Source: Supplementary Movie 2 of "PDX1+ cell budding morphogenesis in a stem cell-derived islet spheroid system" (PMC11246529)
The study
The authors differentiate human stem cells in seven stages towards pancreatic islet cells, obtaining small "islet buds", and examine how the buds form, how their cells are arranged and how they function.

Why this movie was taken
It is part of the functional testing of single buds at Stage 7, the last stage (Movie 1 is a Stage 6 bud). The bud (Mel1 INS-GFP human embryonic stem cell line, according to the figure legend) was loaded with the calcium dye Cal-520 AM (grey, brighter when calcium rises), held in a microfluidic chip at 37°C and filmed by spinning-disc confocal, 40x objective, 488 nm excitation. The line also carries GFP in insulin-positive cells, so resting brightness may not be calcium alone. Single panel. Labels give the glucose concentration and time: 3.3 mM for 5 min, then 16.7 mM for 20 min. Methods state one image per 0.6 s; the file seems to show about one distinct image per 3 s. No scale bar; buds are typically 80-100 µm.

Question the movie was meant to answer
Does calcium in the bud's cells change when glucose is raised, and how do the cells' signals compare in time?

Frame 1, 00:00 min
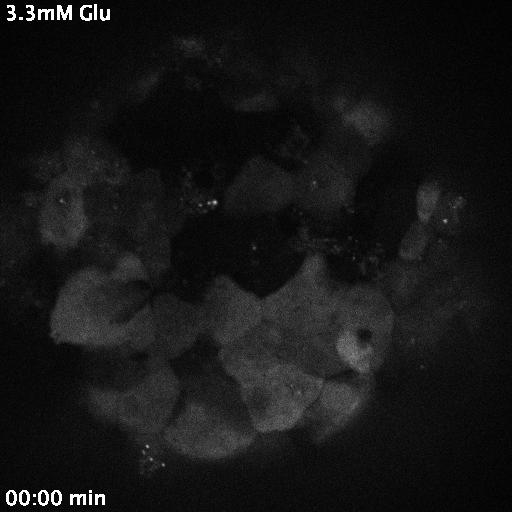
This islet bud is a small cluster of stem-cell-derived endocrine cells, expected to be mostly insulin-producing beta-like cells with some other hormone cell types, which this dye cannot tell apart. In mature beta cells, glucose enters and is metabolised, ATP rises relative to ADP, K-ATP channels close, the membrane depolarises, and calcium enters through voltage-gated channels to trigger insulin release. Gap junctions (connexin 36 in native islets) pass depolarisation between neighbours, so their calcium tends to rise and oscillate together. Stepping glucose from 3.3 to 16.7 mM asks whether these cells have this coupling of metabolism to calcium, and whether they act as a unit.

At 3.3 mM, K-ATP channels should be largely open and the cells electrically quiet. The bud fits that: the tightly apposed polygonal cells on its lower side hold a modest, fairly even Cal-520 signal, and none flares well above its neighbours. One small crescent-shaped cell around a dark, probably vacuolar, space is brighter; higher calcium, more dye or more INS-GFP could each explain it. The dark interior areas may be poorly loaded cells or gaps, and the puncta are probably dye trapped in vesicles or debris. A single frame gives a baseline, but cannot show whether calcium is steady.

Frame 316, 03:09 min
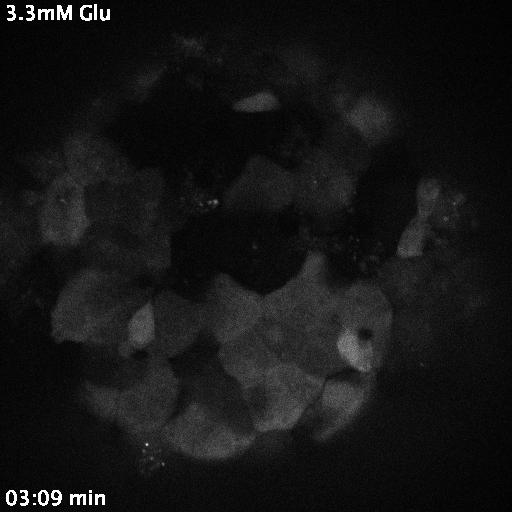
At low glucose most of the bud stays quiet, but about ten scattered cells fire calcium transients on their own. A cluster of flattened cells at the inner side of the upper rim flashes every 15–25 s, each flash lasting a few seconds and roughly doubling the signal. The spindle-shaped cell wedged beside the large left-hand cell fires repeatedly and is bright again at 03:09. The two small cells at the right edge rise together at about 00:48–01:00, and the lower one again from about 03:00. Immediate neighbours barely change, so these cells are probably poorly coupled to them.

The crescent cell belongs to this group: its signal swings up and down by about a third while drifting lower, and 03:09 is one of its peaks. Swings this fast are calcium, not extra dye or INS-GFP. In other stem-cell-derived islets a subset of cells likewise oscillates at low glucose (PMC9287162); here they could be alpha-like, delta-like or immature beta-like, and the dye cannot decide.

The polygonal cells hold steady, as expected with K-ATP channels open. The large left-hand cell has dimmed steadily since 00:00, so that first frame was not a fully quiet baseline.

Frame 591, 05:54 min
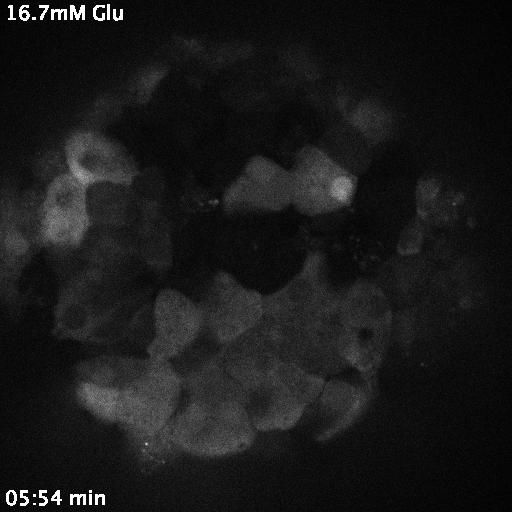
Glucose first lowers calcium across nearly the whole bud, and only then raises it. From about 05:00 the signal sinks in almost every cell, reaching a minimum near 05:30–05:45, typically about 15% below baseline and 25–45% lower in some cells. Other work on beta cells describes such a dip: fresh ATP probably drives SERCA pumps that move calcium into the endoplasmic reticulum before K-ATP channels have closed. That would mean glucose is already being metabolised. Nothing here reports the store, so the mechanism is a guess.

The rise then begins in a few first responders. A flattened cell at the lower-left rim brightens by about 05:42, two cells at the upper-left rim by 05:48, one of the pair above the central dark area at 05:51 and its partner at 05:54, when several lower-left cells and the lobed cell have also risen. The lag fits solution exchange plus time for channel closure and depolarisation. Most of the right-hand polygonal cells remain at their minimum.

The crescent cell quietens by about 04:15, before the switch. The spindle and most upper-rim cells keep firing until about 04:45, then pause, too close to the switch to say whether glucose stopped them.

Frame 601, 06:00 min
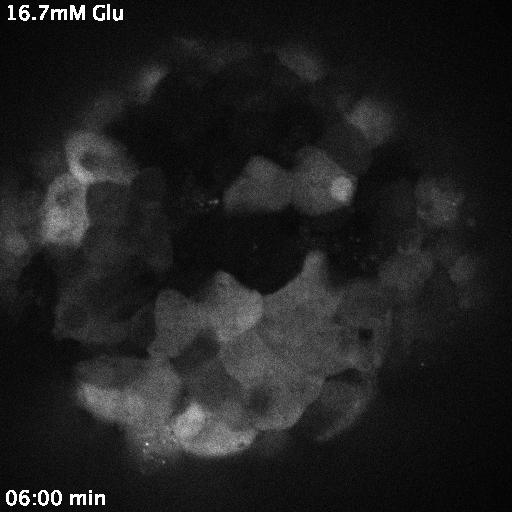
The lower, polygonal-cell side of the bud now joins the glucose response within about 6 s, recruited in order from the left. By 05:57 a small bright body at the lower rim has flared, its flattened neighbour has brightened, and so has the left sheet cell bordering the central dark area. By 06:00 the rise has reached the middle of the sheet and cells at the upper right rim and outside the right edge, while the thin right-edge cell and the flattened lower-right cell remain near their minimum. Orderly spread between touching cells favours depolarisation passing through gap junctions, although a graded glucose threshold could give the same order, and one image per 3 s cannot follow the electrical signal itself.

The two darker cells enclosed beside the sheet's lower left respond too: each more than doubles from its minimum, starting before 05:54, and looks dim only because its resting signal is low. The lobed cell, these enclosed cells and an upper lower-left cell all dip at 05:57 and rebound at 06:00, so cells on that side share brief fluctuations from the outset. The large left-hand cell has hardly begun to rise.

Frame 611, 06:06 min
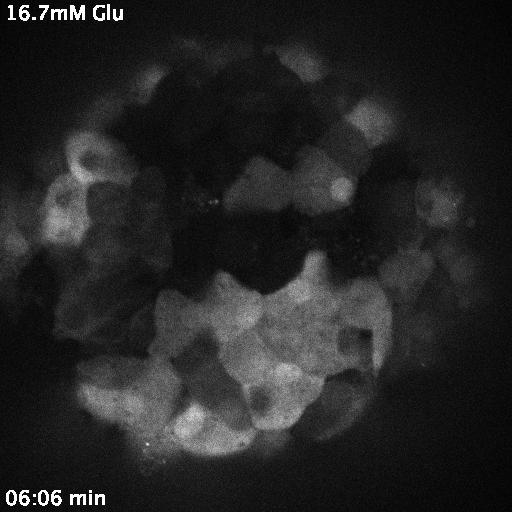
The glucose response keeps advancing across the sheet toward the right edge. The lower-rim cell with the dark spot, already rising at 06:00, climbs steeply through 06:03 to 06:06, and the upper sheet cell and the thin cell along the bud's edge follow by 06:06. Half-rise times run from about 05:54 in the lobed cell to 06:06 here, only about 3 µm/s if the bud is 80–100 µm wide. Calcium waves during established oscillations in mouse islets are far faster, around 70 µm/s (PMC3855743), but the first response after a glucose step spreads from first-responder cells at 0.16–3.3 µm/s (PMC9506623). The pace here therefore fits an ordinary first-phase response, probably staggered thresholds assisted by coupling.

The crescent cell stays low and now stands out as a dark square against its active neighbours, so contact alone does not recruit it; it may be uncoupled or another endocrine type. The flattened lower-right cell is also still low. The left-hand cell above the central dark area and the small bright body beside the pair are meanwhile fading from an early peak, so the bud's regions are out of phase.

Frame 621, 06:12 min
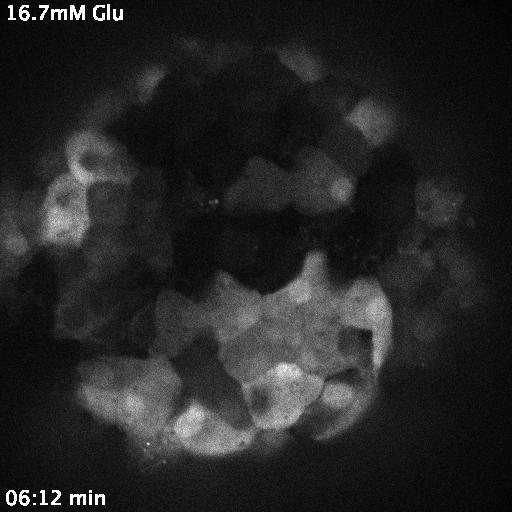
The bud's glucose response is still spreading to late cells while early ones slip from their first peak. The flattened lower-right cell now responds, last in the sheet: a bright oval appears in it at 06:09 and strengthens by 06:12, with a weaker rise along its outer edge. Its delay argues for a late threshold or weak coupling rather than a non-responding cell type.

The oval is probably the nucleus, where calcium follows the cytosol through nuclear pores and Cal-520 often fluoresces more strongly, though a small overlapping cell could look the same. A similar oval has emerged in the thin right-edge cell. Some small bright bodies, such as the one that rose in the same image as its larger partner above the central dark area, may therefore be nuclei, and the lower-rim cell's dark spot may be a vacuole.

The upper lower-left cell also rises, while the lobed cell, the left sheet cell and the cells outside the right edge fall back by 06:09–06:12, perhaps as channels close briefly and calcium is pumped out. The crescent cell, still a dark square among active neighbours, has not been recruited.

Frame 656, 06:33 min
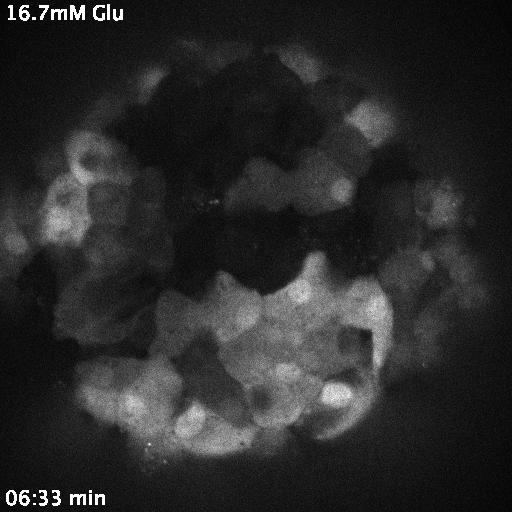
Calcium in the glucose-stimulated bud now settles onto a high plateau across the polygonal sheet, while individual cells keep their own timing. The lower-rim cell with the dark spot declines gradually from 06:12 to 06:33, and its bright oval dims with it, which supports that oval being its nucleus. Next to it, the flattened lower-right cell climbs quickly by 06:15 and then stays high, so neighbours in contact move in opposite directions. The plateau probably reflects continued channel opening balanced by pumping; the rim cell may be closing channels or clearing calcium faster.

Cells outside the sheet's right edge, which had faded, rise again by 06:30–06:33, suggesting repeated activity rather than one response. The large left-hand cell is climbing slowly, so it is a late responder.

A patch in the dark upper interior flashes at 06:27. It lies where a flattened upper-rim cell fired at 3.3 mM glucose, so that cell has probably resumed its own firing after a pause of more than a minute spanning the switch. The crescent cell remains low.

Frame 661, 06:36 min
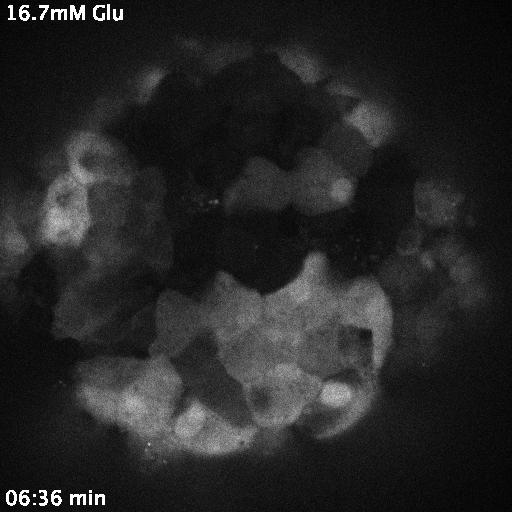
The bud's active cells drop calcium together within about 3 s. Between 06:33 and 06:36 the thin right-edge cell loses nearly 30% of its signal, the upper and left sheet cells' ovals about 25%, the flattened lower-right cell's oval about 20%, and the cells outside the right edge about a third; the middle of the sheet dips less. Borders, the crescent cell's dark corner and the debris stay as they were, so the cells have dimmed in place rather than moved through focus. The upper-left rim cells, the large left-hand cell and the left member of the pair above the central dark area hardly change, which rules out a lamp flicker.

A fall shared by touching cells and by cells outside the sheet fits a pause in channel opening passed through gap junctions, while pumps keep clearing calcium. A common drive would look the same. Signal stays well above the 3.3 mM level, so the pause is partial.

With the haze from active cells above reduced, outlines of small cells outside the right edge become easier to see, and a sliver of the upper right rim brightens.

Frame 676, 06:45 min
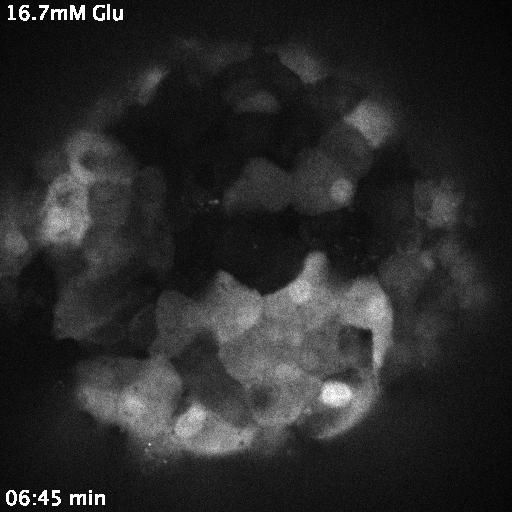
The cells that fell together now recover together, so part of the bud is fluctuating as a group on top of its glucose plateau. Signal is lowest at about 06:39. By 06:42–06:45 the upper and left sheet cells, the thin right-edge cell, the flattened lower-right cell, the lower-rim cell and the cells outside the right edge are all higher, in their cell bodies as well as their probable nuclei; the middle of the sheet gains about 20%. Channels probably reopen in a burst that briefly outpaces pumping. Since the dip lasted only one or two images, the order in which cells recover cannot be resolved, but no cell lags by more than about 3–6 s. Gap-junction coupling between beta-like cells is the likely link, though a shared drive is possible.

The size of the swing differs: large in the right-edge cell, small in the middle of the sheet and nearly absent in the upper-left rim cells, which may be less well coupled to this group.

The cell in the dark upper interior lights again at 06:42, about 15 s after its first flash. Its firing does not follow the sheet's swings closely, so it appears to run independently.

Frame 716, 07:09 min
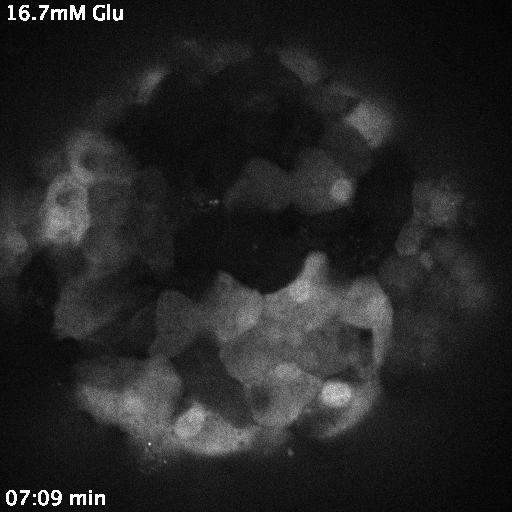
The bud's responding cells hold their plateau, peak a little higher around 07:00, and then drop together again at 07:09. Between 07:06 and 07:09 the thin right-edge cell and the cells outside the right edge lose about 30%, the upper sheet cell's oval and the left sheet cell's about 15%, and the lobed, enclosed and lower-rim cells somewhat less. The cells' outlines do not move, and the pattern repeats that of 06:36, about 30 s earlier, so this is a second shared calcium dip, probably another brief pause in channel opening spread through coupled cells. It starts from plateau and remains well above the 3.3 mM level.

Other cells keep separate time. A small cell at the upper right rim flashes at 06:57 and 07:06, and the lower of the two small right-edge cells rises briefly at 07:00 and 07:09, which explains the outlines that appear there. The cell in the dark upper interior stays raised, flickering, from 06:42 to about 07:00 and is nearly dark by 07:06. These cells fire across the sheet's plateau and dips alike, so they are probably not coupled to it.

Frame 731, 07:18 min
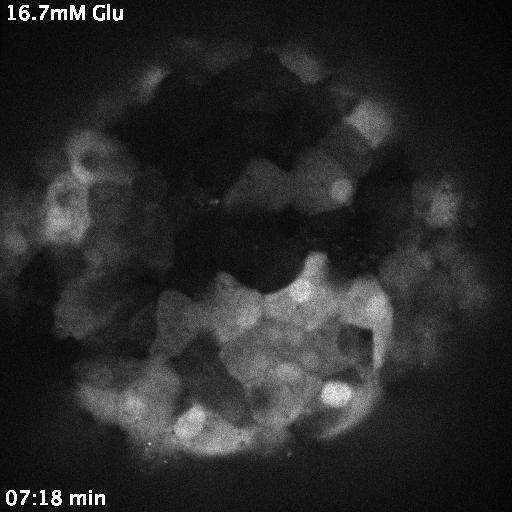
The bud's active cells climb back from their second shared dip, this time over about 9 s. The upper sheet cell's body and probable nucleus rise step by step from 07:09 to 07:18; the thin right-edge cell stays low until 07:15 and then jumps by about 30%, together with the speckled cell outside the right edge. The left sheet cell, middle of the sheet, lower-rim cell, lobed cell and flattened lower-right cell are also higher by 07:18. Channels probably reopen in a burst that briefly outpaces pumping.

The slow recovery shows small offsets: cells along the upper sheet lead and the right edge follows by a few seconds. That order would suit weak coupling, in which neighbours pull one another toward threshold without being locked together. If these cells are coupled, the junctions do not equalise their calcium, since the upper cell stands far above the middle of the sheet along their shared border.

The crescent cell changes only slightly, about as much as stray light from its neighbours would give, so it still takes no part.

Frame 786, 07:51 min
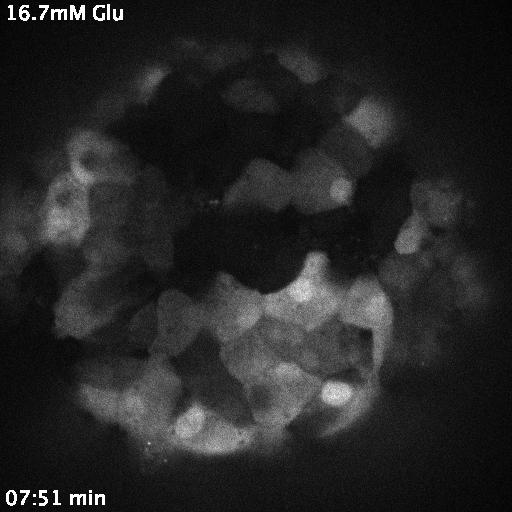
A small elongated cell outside the sheet's right edge fires a calcium transient of its own. It is indistinct at 07:39, more than doubles by 07:45 and is still high at 07:51. It is the lower of the two small right-edge cells that fired at 3.3 mM glucose, so high glucose did not recruit it; it is probably another endocrine type or an immature beta-like cell with spontaneous activity. The speckled cell just above it fluctuates with the sheet instead, so close neighbours belong to different groups.

The cell in the dark upper interior also keeps its own activity, bright by 07:27–07:30, faint at 07:39 and bright again by 07:45, at intervals much like those before the switch.

The sheet dips together again at about 07:39, more weakly than before. The upper sheet cell then reaches its highest level near 07:45 while the middle of the sheet slips.

The large left-hand cell, dim when the sheet first responded, has climbed slowly and has nearly doubled since 06:00. It is therefore a late, gradual glucose responder, perhaps with slower metabolism or weak coupling, rather than a silent cell.

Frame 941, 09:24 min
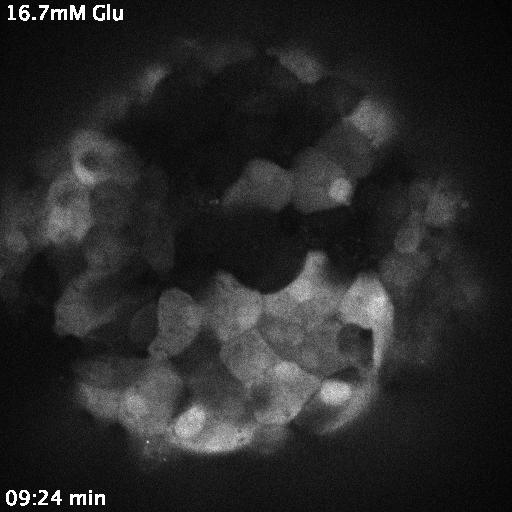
The bud sustains its glucose plateau for another minute and a half while its responding cells go on dipping and recovering together. Shared dips of roughly 6–9% come near 08:03, 08:24, 08:42 and 09:15, so the interval has been irregular, about 20–30 s since the plateau formed. They reach the sheet, the lobed and enclosed cells and the cells outside the right edge, in different degree. Coupled bursts of channel opening, with pumps clearing calcium between them, would explain this.

Slower changes differ from cell to cell. The upper sheet cell falls by about a quarter by 08:36 and partly recovers, the thin right-edge cell climbs from about 08:30, the lobed cell rises by about a fifth, and the large left-hand cell completes its slow rise and levels off by about 08:30. Each cell probably sets its own balance of channel opening and clearance.

The elongated cell outside the right edge is back near its previous level by 08:36 and fires a second, brief transient at 09:24. The cell in the dark upper interior continues to flash every 10–25 s. The crescent cell remains unrecruited.

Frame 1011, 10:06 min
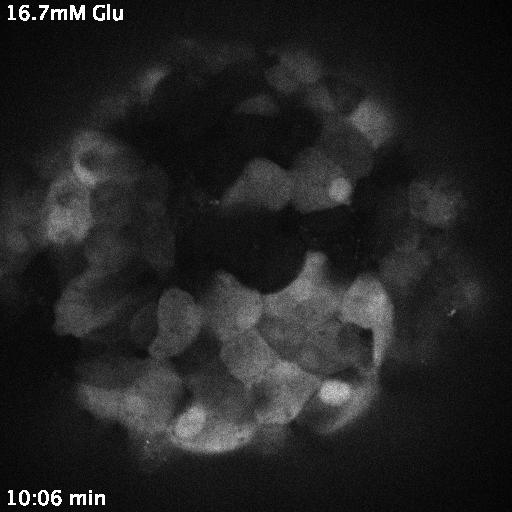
The bud keeps its glucose-driven plateau, and on its left side two spontaneously active cells fire brief, isolated calcium transients. At 09:45 the narrow cell bordering the central dark area and the small spindle cell just left of the lobed cell are both brighter, and both are back near baseline by 09:51, while the cells around them barely change. They are not in contact, so their coincidence may be chance. Both fired in the same way at 3.3 mM, so high glucose is not their trigger. Such short events suggest a burst of channel opening quickly cleared, rather than the sustained entry seen in the sheet.

The cell in the dark upper interior is raised through much of 09:51–10:06, peaking at 10:03, in a run of closely spaced flashes. The elongated cell outside the right edge has faded by 09:27.

At 10:06 the sheet, the thin right-edge cell and the cells outside the right edge dip together by roughly 10–20%. Outlines are unchanged, so this is another shared calcium dip, like those seen since 06:36, rather than recovery from glucose.

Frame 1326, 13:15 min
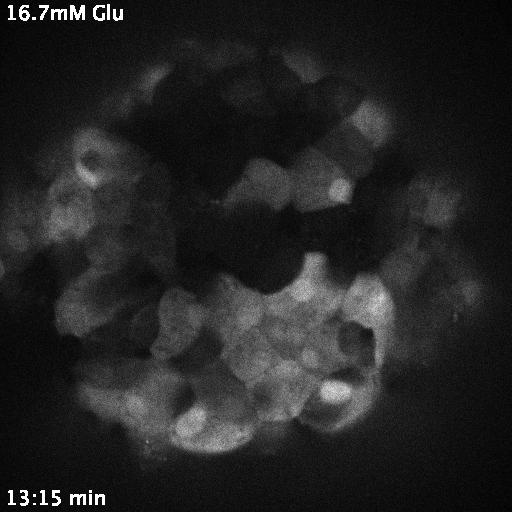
The bud still holds its glucose-driven plateau about eight minutes after the step, but the plateau has begun to decline. From about 11:45 the lower-rim, left and right-edge sheet cells lose signal gradually, while the middle of the sheet changes little. The middle cells, lower than their neighbours since the first minutes, therefore look more alike with the left and lower-rim cells at 13:15, mainly because those have come down. Clearance is probably gaining slowly on calcium entry; dye bleaching may contribute, but the large left-hand cell keeps its level.

On this slope the sheet still fluctuates as a group. A shared dip is lowest at about 12:39–12:42, when the upper, right-edge and middle cells are all reduced, and all are higher again at 13:12–13:15. The dips are shallower than in the first minutes and the cells' agreement is looser, which would fit weakening coupled bursts.

The crescent cell remains low, so recruitment is still incomplete. Spontaneous cells continue: the upper-interior cell flashes at 10:06, 11:42 and 12:12, among other times, and the narrow cell bordering the central dark area fires near 12:06.

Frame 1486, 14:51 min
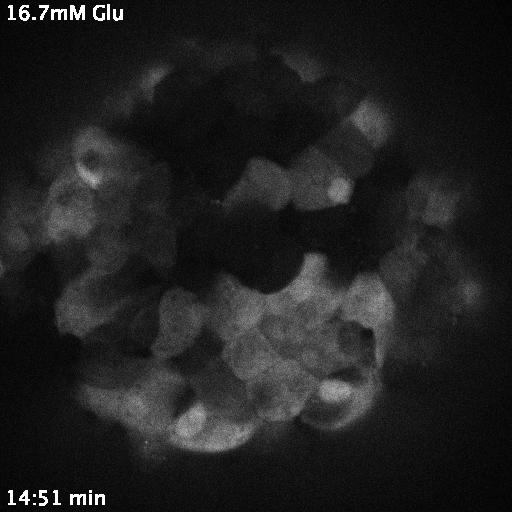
The bud keeps its glucose-driven plateau, but calcium sags gradually and fairly evenly across the sheet. From 13:15 to 13:30 the upper, right-edge, lower-rim and middle cells all slip by about 5–8%, and by 14:51 the upper, right-edge and lower-rim cells are down about 15–20% and the middle cells about 10%. Calcium clearance probably now slightly exceeds entry in most of them. Bleaching alone would not explain it, because the large left-hand cell holds its level and a small cell far outside the right edge is slowly brightening.

Short fluctuations persist on this slope. At 14:51 the upper cell's oval and the right-edge cell are lower than in the images just before and after, a brief dip of about 5% shared with much of the sheet.

The spontaneous cells are unaffected. Those in the upper interior go on flashing between these times, although the best-followed one is quiet at both 13:15 and 14:51, and the narrow cell beside the central dark area fires briefly near 14:15 and 14:30. Their activity and the sheet's are evidently separate.

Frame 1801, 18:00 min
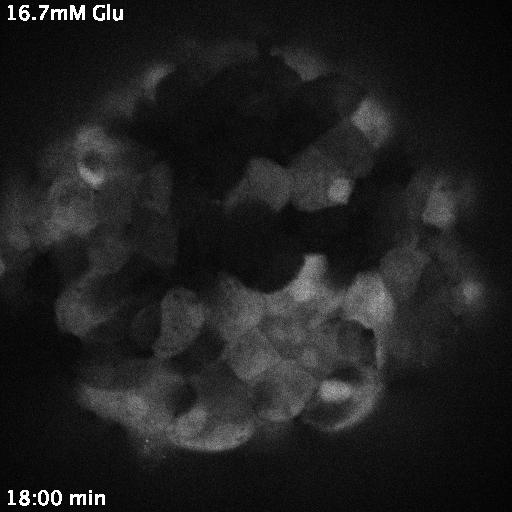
The bud is still on a slowly declining glucose plateau about 13 minutes after the step, and a few cells show a brief late calcium rise. The upper sheet cell's probable nucleus and the thin right-edge cell brighten by about 15% at 18:00 compared with 17:57. The speckled cell outside the right edge and the narrow cell bordering the central dark area rise more strongly in that same image. The middle of the sheet does not follow. Cell borders and the crescent cell's dark corner are unchanged, so these are probably real bursts of channel opening; the narrow cell had fired spontaneously before.

The lower-rim cell has drifted down by about a fifth since 14:51, and its oval has lost contrast, as calcium clearance overtakes entry. The rest of the sheet declines less. The flattened lower-right cell keeps a bright oval.

The small cell far outside the sheet's right edge behaves oppositely: it climbs steadily from about 17:00 and is brighter at 18:00 than at any earlier time. It may be a cell with a slowly rising calcium load or one that is becoming stressed; the dye cannot distinguish these.

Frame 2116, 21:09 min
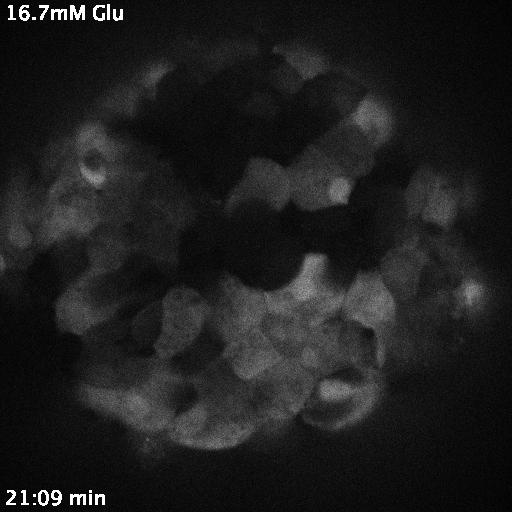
The bud stays on its slowly sagging plateau about 16 minutes after the glucose step, so calcium entry still nearly balances clearance in most responding cells. The small bright body at the lower rim that flared early in the response and its flattened neighbour brighten together by 18:30, by about a quarter and a tenth, then fade to below their 18:00 level by 21:09. If the small body is the neighbour's nucleus, this is one cell's burst; if it is a separate cell, the shared timing suggests local coupling. The middle of the sheet barely follows. The upper sheet cell dips to about 20:06 and recovers by 21:06, too slight and irregular a change to call a slow oscillation.

The narrow cell bordering the central dark area is back at baseline right after 18:00, so that was a short transient. Outside the right edge, the speckled cell flickers from image to image around a falling level, while the small cell farther out keeps climbing, by about 30% over these three minutes. The upper-interior cells continue to flash. The crescent cell remains low.

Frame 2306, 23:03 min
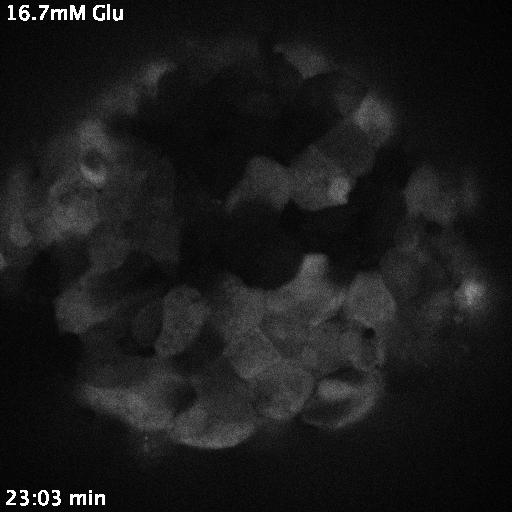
The bud's glucose plateau holds until about 22:45 and then begins to give way in many cells together. From 21:09 to 22:45 the upper sheet cell stays well above the middle cells and declines only modestly. Within the next 18 s it loses about a fifth of its signal, the right-edge cell about as much, and the left, middle and lower-right cells roughly 10–15%, flattening the contrast across the sheet. The cells' borders stay in place, so calcium is falling, probably as channels close across coupled or similarly driven cells.

The crescent cell's dark square shrinks to a round vacuole at the same time. Its own signal has not fallen; the bright neighbours that outlined the square have dimmed.

Cells that do not join argue against bleaching or weaker illumination: the small cell far outside the right edge stays bright after its long climb, one upper-left rim cell barely changes, and spontaneous cells in the upper interior still flash. The label still reads 16.7 mM, so nothing in the movie shows why the fall begins.

